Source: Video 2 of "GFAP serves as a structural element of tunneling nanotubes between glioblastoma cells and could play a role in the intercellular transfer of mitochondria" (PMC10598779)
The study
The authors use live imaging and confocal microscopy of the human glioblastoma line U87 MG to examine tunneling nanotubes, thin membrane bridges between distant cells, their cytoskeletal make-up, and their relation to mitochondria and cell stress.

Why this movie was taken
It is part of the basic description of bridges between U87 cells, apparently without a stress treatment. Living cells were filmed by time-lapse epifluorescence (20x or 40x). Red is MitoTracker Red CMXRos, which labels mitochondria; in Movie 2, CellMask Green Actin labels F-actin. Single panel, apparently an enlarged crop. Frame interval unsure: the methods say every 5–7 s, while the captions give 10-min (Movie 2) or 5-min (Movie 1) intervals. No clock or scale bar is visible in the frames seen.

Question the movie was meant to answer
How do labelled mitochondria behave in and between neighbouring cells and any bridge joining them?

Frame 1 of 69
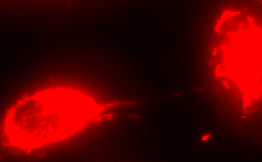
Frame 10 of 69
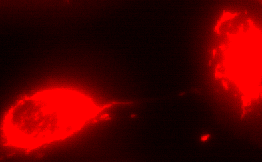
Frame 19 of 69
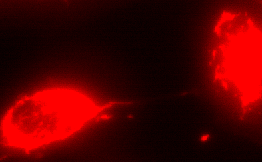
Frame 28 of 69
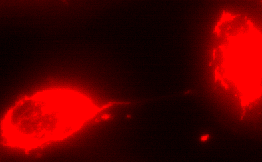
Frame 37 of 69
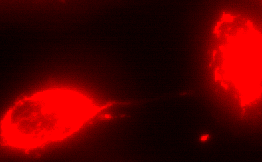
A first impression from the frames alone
Two bridge mitochondria converge from opposite sides and stop where they meet. Seen: the brighter body moves toward the neighbour while a fainter one, starting close to the neighbour, moves back, until they merge visually around frames 20-22 and the advance stops. Rigid sliding of the tube or field drift would move both the same way, so it is a poor explanation. Inference: motors act separately on each organelle, and the tube may be too narrow for them to pass. If the fainter body came from the neighbour, this would be opposing traffic from both cells, but its origin was not filmed.

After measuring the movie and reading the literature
Two mitochondria-like spots approach along a cell bridge
In one pair filmed on one bridge between two brain-tumour cells, a mitochondrion-like spot creeps toward the neighbour while a fainter, blurrier spot creeps the other way; they draw close, the first pauses about ten frames and then steps back.

What could not be tested comes first: whether both spots lie in one tube, which cell the fainter one came from, and whether one stopped the other. The file holds one encounter, in one colour and one focal plane. The test I could run, width across the bridge, went against the fainter spot being a compact organelle.

Between a teardrop-shaped U87 cell and its neighbour runs a thin bridge with two MitoTracker-positive spots. In this one pair the convergence is real. The brighter spot advances from pixel 176 to 187 in 21 frames while the fainter signal moves from 199 to 194; the gap falls from 23 to about 6 pixels. Debris shifts under a pixel, as do puncta on the neighbour's near margin, though many are saturated. An artificial spot fading in place does not appear to move.

The 'stop' is temporary. The bright spot holds for about ten frames, retreats five pixels by frame 35 and later returns part-way. Two near-equal peaks six pixels apart are seen at the end. In frames 26-31 two objects cannot be told from one.

My preferred reading, at about even odds, is slow, stop-and-go movement of two organelles on one bridge. Speeds of very roughly 4-21 nanometres per second, given uncertain scale and interval, are compatible with glioblastoma nanotubes elsewhere. Signal continues along the line between the spots. Against it, the fainter spot is two to three times broader across the bridge, sits one to two pixels off its line, dims, and lies in glow whose contours also shift left. It may be the foot of the bridge or a protrusion of the neighbour. Motors are inferred. Blocking rests on one coincidence.

Opposed movement recurs in one of two distinct other movies. In Video1 two bodies diverge, and another pair approaches to about seven pixels before one falls back, part of that approach being drift. Video3 shows none clearly; Video4 is an exact copy of Video3, leaving no control-versus-staurosporine comparison.

The cells are those of Figure 4D, control, not Figure 1. The paper prints two time points and says only that mitochondria travel in the bridges; Figure 3, cited by the supplement, has no time-lapse. Mitochondria moving oppositely from both cells, with pauses, are published for lymphoma nanotubes, and both directions for glioblastoma. What remains new is one close approach with a back-step: a small example of known behaviour.

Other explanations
1) B is the wide or out-of-focus foot of the bridge, or a small protrusion of the neighbour, shifting left (about 33%). For: width 2.3-4.1 px, off-axis 1.1-2.2 px, dimming; glow contours shift similarly. Against: near-margin puncta move at most about 0.8 px while B moves 5, though a protrusion could move on its own.
2) Two processes or depths overlapping in projection (about 10%). For: widefield, no z-stack, B off-axis. Against: signal joins them on the line; they stay together to the end.
3) Fading, glow or drift artefact (about 3%). Against: injection controls, debris.
4) Mechanical shortening of the tube (about 4%). For: the left thread tip retracts 3.8 px by frame 20. Against: A moves opposite to that retraction.
Within any of these, frames 26-31 cannot tell overlap from brief fusion, and the late pair could be A dividing.

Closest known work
NEAREST OPENED: PMC11011538 (passages). B-lymphoma nanotubes: in bidirectional transport mitochondria come from both cells and move in opposite directions, with saltatory motion and frequent stops. Same: opposite movement in a bridge, pausing. Differs: cell type, motors tested there; no near-contact back-step in the passages read.
PMC13578765 (opened, passages): glioblastoma nanotubes with anterograde, retrograde and static mitochondrial tracks, median maximum 16.2 nm/s, mitochondria-filled dilations. Same: tumour type, speed, both directions. Differs: no meeting pair in the passages read.
Not opened, abstracts only: PMC8282675 (glioblastoma mitochondria passed to astrocytes); PMC6334941 (theory of solid bodies in membrane tubes); PMC10662051 (vesicles with dynein and kinesin reverse without regulators, a check, so a back-step needs no collision).
LEFT AS NEW: only the time course of 1 close approach, pause and back-step in a U87 bridge.

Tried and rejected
A check failed because frame 69 has a different shape. The first debris crop missed the debris, redone in a check. Phase correlation on the saturated cells read about 0 for the left cell and was replaced by punctum tracking. Static fade and glow bias rejected by injection. Video4 rejected as a control: a copy of Video3. Searches for colliding or stalling mitochondria in nanotubes found nothing specific. The perpendicular-width test did not support B as a compact organelle and lowered my estimate.

